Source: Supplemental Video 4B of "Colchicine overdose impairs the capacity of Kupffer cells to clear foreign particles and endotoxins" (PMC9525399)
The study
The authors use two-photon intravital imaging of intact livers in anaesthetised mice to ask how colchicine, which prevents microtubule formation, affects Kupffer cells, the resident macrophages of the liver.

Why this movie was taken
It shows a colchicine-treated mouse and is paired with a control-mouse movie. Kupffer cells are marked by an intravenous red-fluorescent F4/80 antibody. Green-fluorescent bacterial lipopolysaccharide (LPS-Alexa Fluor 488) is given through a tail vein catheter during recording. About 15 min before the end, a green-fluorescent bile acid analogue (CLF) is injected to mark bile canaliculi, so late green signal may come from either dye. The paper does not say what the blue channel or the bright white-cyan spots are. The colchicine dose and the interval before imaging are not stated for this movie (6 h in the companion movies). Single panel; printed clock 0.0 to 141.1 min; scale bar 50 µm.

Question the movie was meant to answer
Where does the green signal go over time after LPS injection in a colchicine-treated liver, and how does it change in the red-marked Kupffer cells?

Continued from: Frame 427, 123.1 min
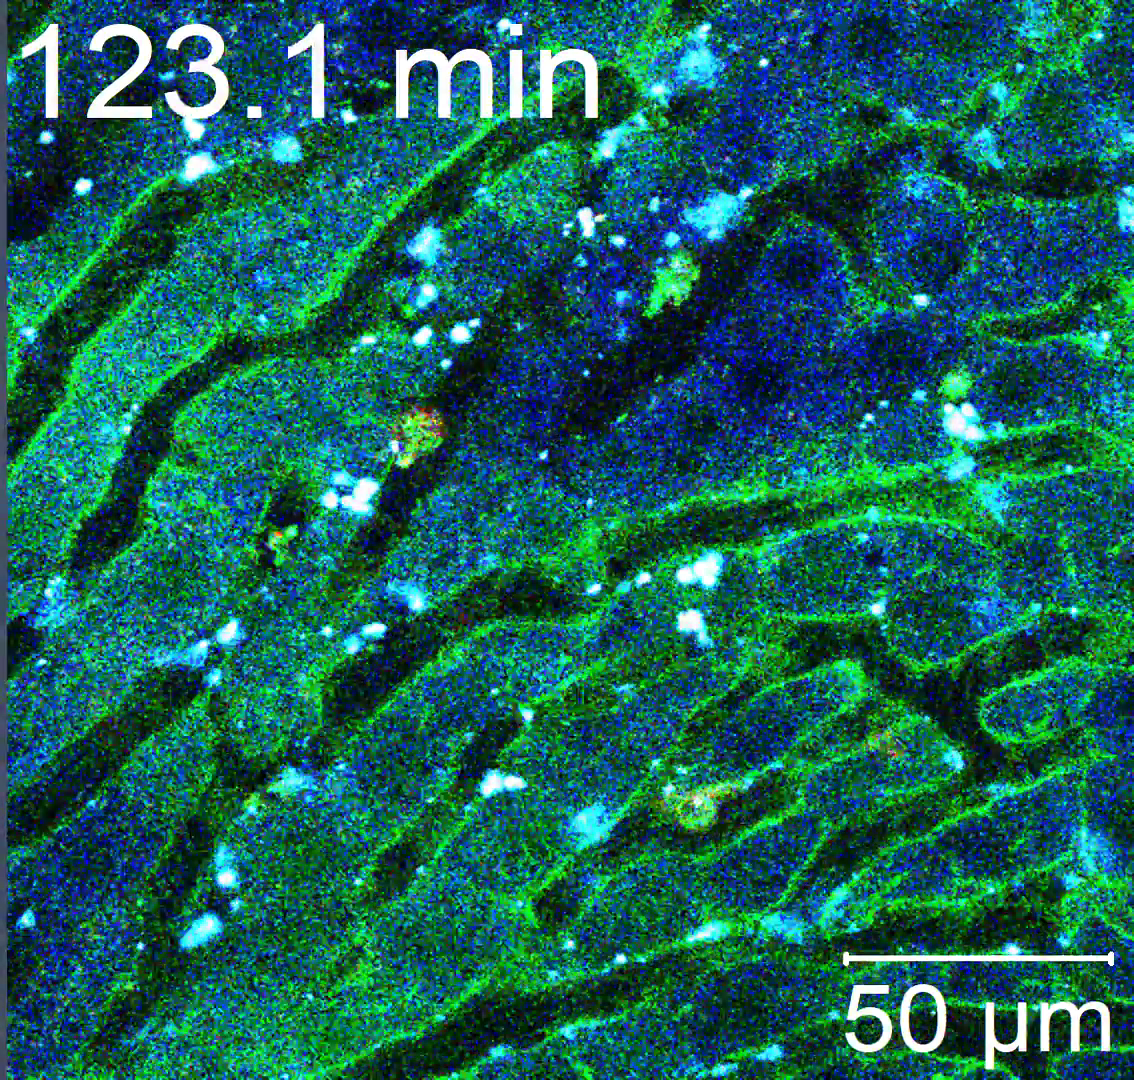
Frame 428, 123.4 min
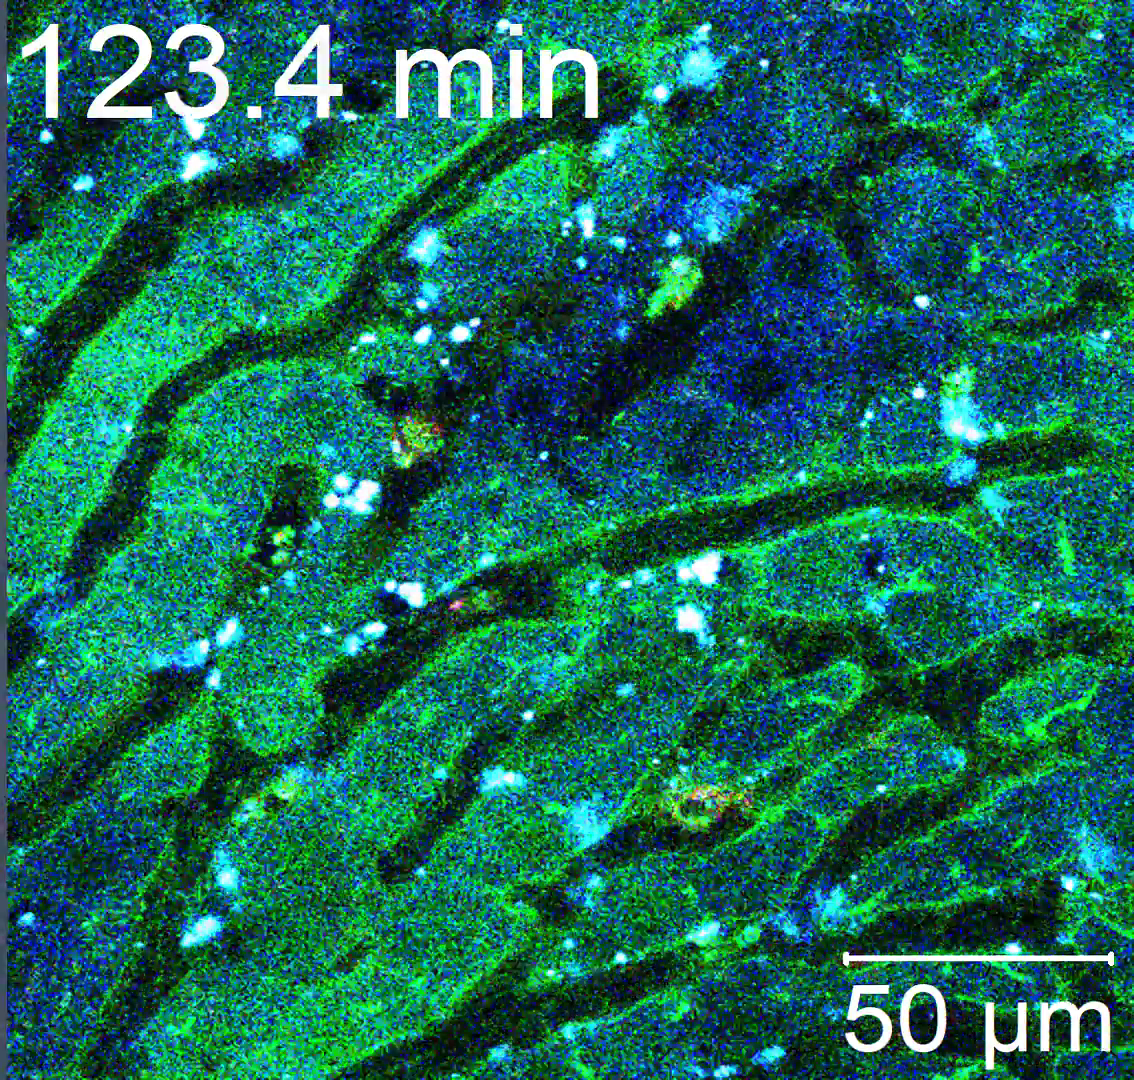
Hepatocytes on the right have probably begun secreting CLF into bile, less than a minute after it filled their sinusoids. By 123.4 min, short bright segments appear inside several plates, including beside a hepatocyte in the plate above the branch point and within the plate end to its right. They lie away from the sinusoid margins, as expected for canaliculi between neighbouring hepatocytes. A small focal shift could expose some segments, but canaliculi were unmarked before CLF. Canalicular pumps, probably Mrp2-type transporters, could drive this step if they are already in the membrane, despite colchicine.

Uptake also continues: the haze deepens on the left and the sinusoid margins weaken. The fainter haze on the right, which I took as less filling, may partly reflect earlier export, and also makes thin canaliculi easier to see.

The channel beside the loaded upper Kupffer cell remains dark. The lower cell keeps its LPS ring and adjacent F4/80 signal, with no clear CLF gain.

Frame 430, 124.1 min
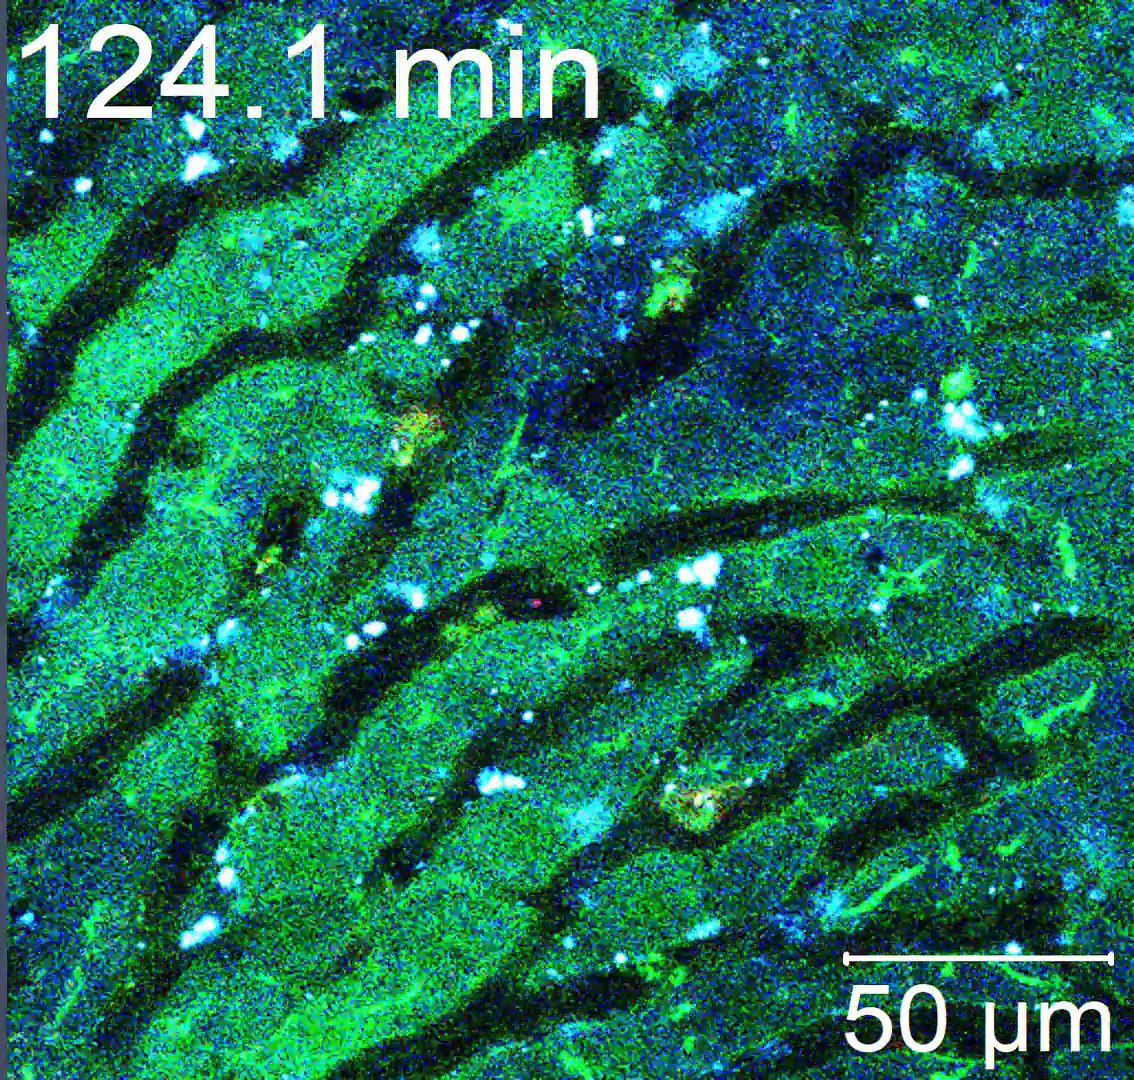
Hepatocytes have nearly finished clearing this CLF pulse from the blood and are moving more of it into bile. The lines along most sinusoid margins persist at 123.8 min but have largely faded by 124.1 min, leaving dark lumens beside brighter plates, so dye held at the hepatocyte surface has probably gone inside.

Segments in the right-hand plate end and the plate above stay in place while the margin lines fade, which strengthens the canalicular reading. A longer segment now stands out in the lower-right plate, with others near the centre and at the lower left. Focal drift, evident at the altered branch point, may reveal some of them. The left plates hold more diffuse dye and show fewer segments, suggesting that uptake there still outpaces secretion.

Hepatocytes beside the loaded upper Kupffer cell remain dim, though neighbouring plates gain some haze, so limited local delivery is still likely. The lower Kupffer cell's ring looks more filled, but this could be another slice rather than CLF uptake.

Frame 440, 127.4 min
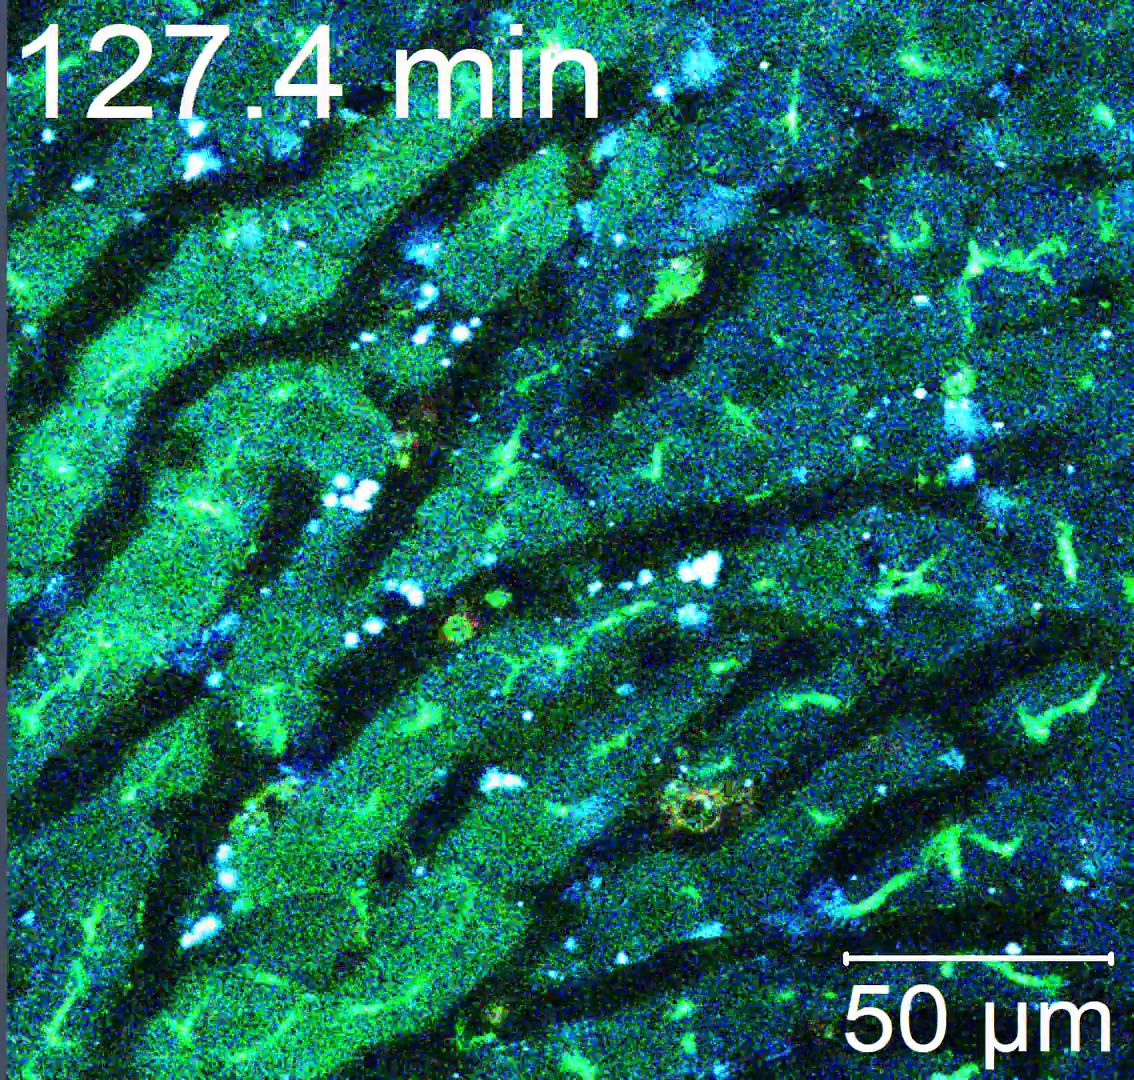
Hepatocytes are now moving CLF from their cytoplasm into a connected bile canalicular network. In the plate below the rounded Kupffer pair, a faint branched line at 124.8 min becomes a long canaliculus by 125.8 min and persists through later focal shifts, so dye is accumulating there. Branched segments also strengthen on the right, where the haze is already falling. The left plates reach their fullest haze at about 125.8 min and gain distinct segments by 127.4 min, so secretion lags there.

The hepatocytes beside the loaded upper Kupffer cell fill late: their haze keeps rising until about 125.8 min and overtakes that of the right-hand plates, and canaliculi then appear among them. Their dye was delayed rather than absent, as expected if it arrives by slow flow or from neighbouring vessels.

The LPS-loaded mobile body crosses the lower sinusoid in the same interval, covering roughly 35 µm in a little over 3 min as it passes the lower-right plates. The vessel lumen around it is dark, so this is a cell crawling along the wall and not plasma dye. The large lower Kupffer cell again shows an LPS ring around a dark centre, with no clear CLF gain. Canalicular export evidently continues despite colchicine.

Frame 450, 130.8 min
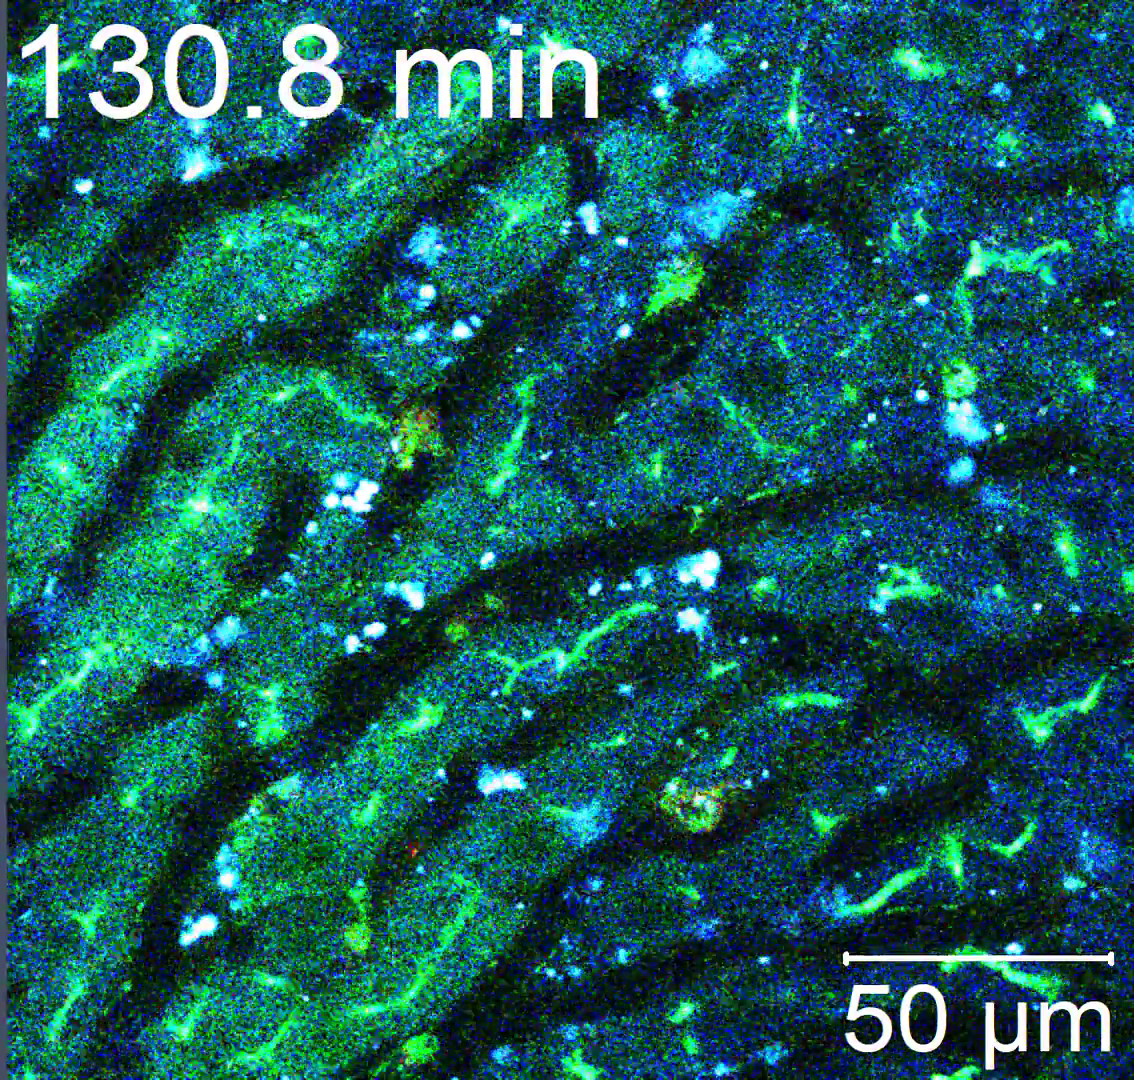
Hepatocytes on the left are now catching up in bile secretion, moving CLF from cytoplasm into canaliculi as uptake from blood has ended. Their haze declines gradually to 130.8 min while canaliculi sharpen, including one along the arched plate toward the Kupffer cell above the deposits. The long canaliculus below the rounded pair also stands out better. Bleaching could contribute to the fading haze, but not to growing canalicular contrast at fixed sites. Sinusoids stay dark, with no sign of bile leaking back into blood.

The Kupffer cell above the deposits returns as a fuller, LPS- and F4/80-positive body from 129.1 min, probably through focus, and its proximity to a CLF-filled canaliculus prevents reading this as LPS gain. The rounded pair again comes and goes at fixed sites.

Near the lower edge, the mobile LPS-positive body advances about 14 µm farther along its sinusoid in 3.4 min. It changes from an open, branched outline to a compact one and then puts out a thin leading process, with a little F4/80 at its rim. It continues the path it has followed from the right, so crawling is far likelier than slices through a stationary cell, and it has slowed since its earlier run.

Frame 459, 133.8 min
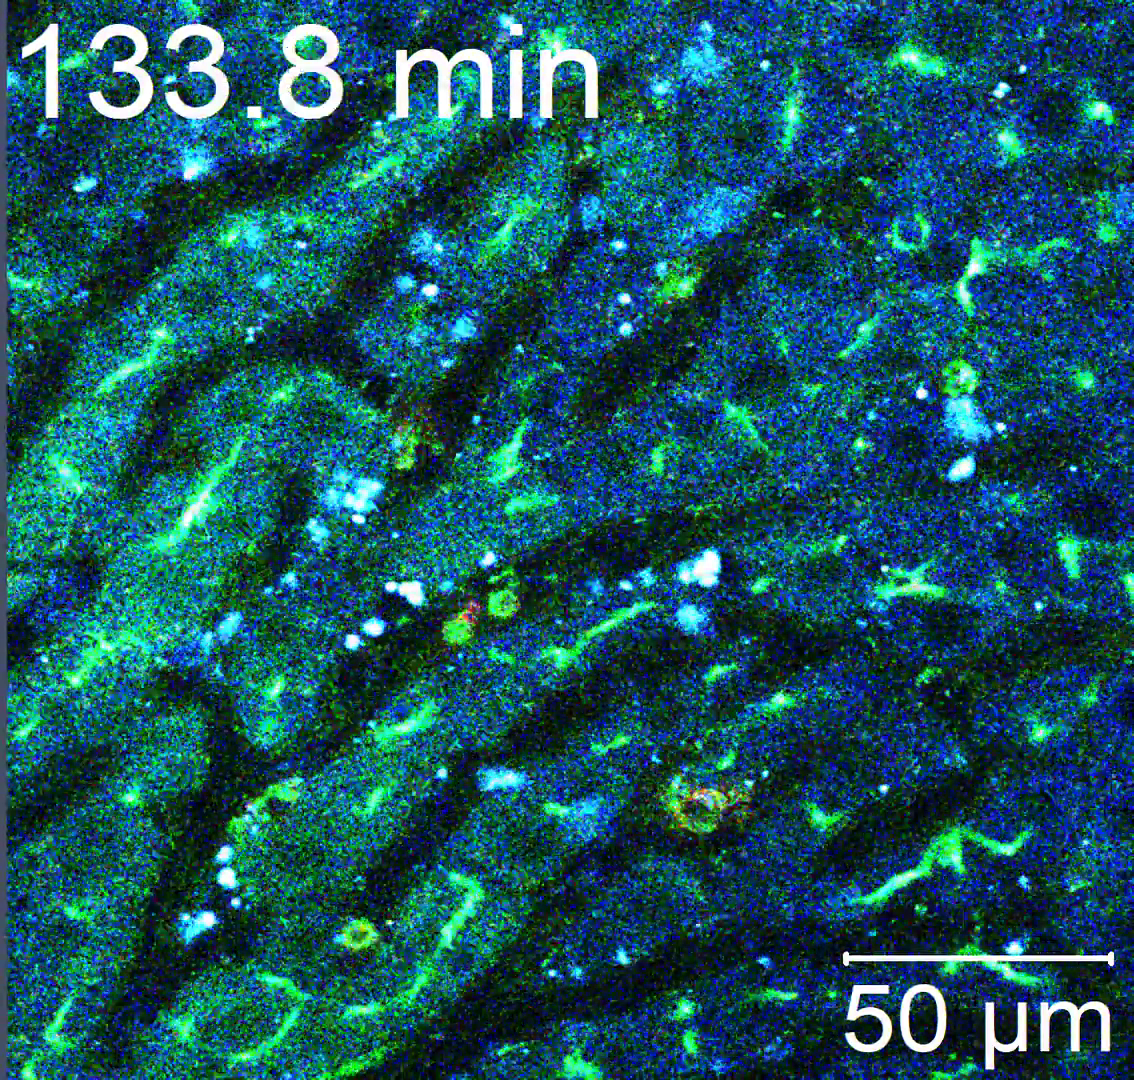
Hepatocytes are still emptying CLF into bile, but slowly now. The haze in the left plates weakens steadily while canaliculi stay bright at fixed sites. Many of their changes in length or branching reverse as focus drifts, so they show no clear remodelling or constriction. Sinusoid lumens remain dark, with no visible backflow of bile dye.

The rounded pair is clearest from 132.4 to 133.1 min, when F4/80-rich material bridges the two shells. This strengthens the reading of one Kupffer cell with large LPS-rimmed vacuoles or lobes, although it could instead be holding two attached or engulfed cells. Similar shells of about 6–7 µm recur in the compact lower body and beside deposits on the right. Rounded leukocytes would also fit these, and colchicine's role cannot be judged here.

The mobile LPS-positive body near the lower edge keeps its direction, stretches into a thin strip along the vessel and is at the image border by about 133 min. Its slow final advance and elongation fit a cell crawling out of view along the sinusoid wall.

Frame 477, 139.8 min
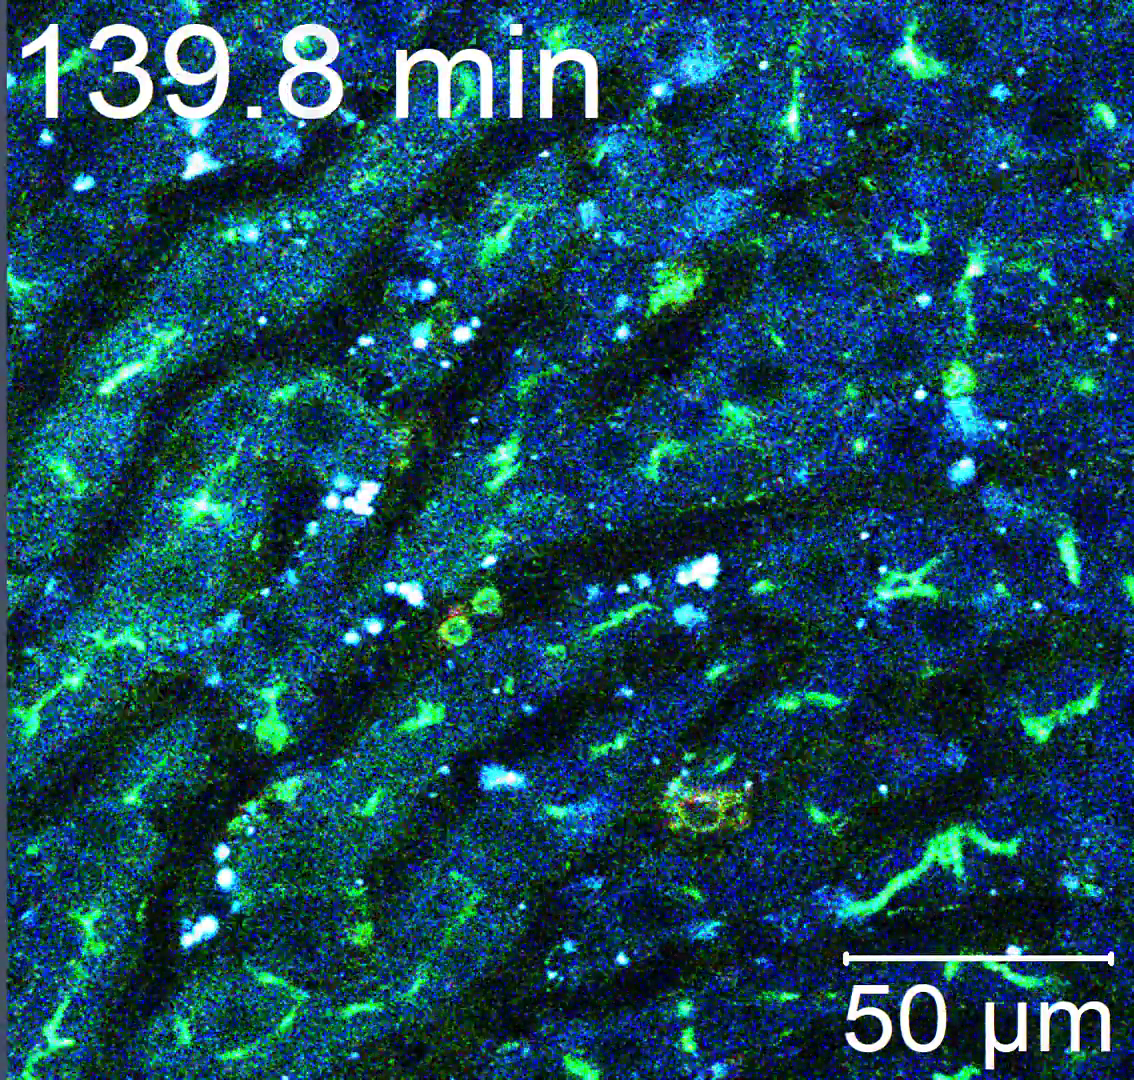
Hepatocytes continue to empty CLF into bile: the haze in the left plates falls gradually through this interval while many canaliculi stay bright in place and the sinusoids stay dark. Bleaching may contribute, but the persistent canalicular contrast favours ongoing secretion, or at least retention of bile dye.

At the plate tip facing the sinusoid junction, a rounded CLF-positive bulge about 6 µm wide sits below a canalicular segment. It is not new: it was already marked at 127.4 min and has come and gone with focus since, being faint at 133.8 min and strongest at 139.8 min. This could be a locally dilated canaliculus or a branch seen end-on; a single site cannot be attributed to colchicine.

The large lower Kupffer cell keeps its LPS and shows a second dark-centred compartment within its F4/80-rich lobe from about 137.8 min. That favours vacuoles over a simple extension. In the rounded pair, the shells close from about 10 to 7.5 µm apart after 137.8 min, so they may be mobile, although focus also shifts. The upper cell's larger outline probably reflects that shift.

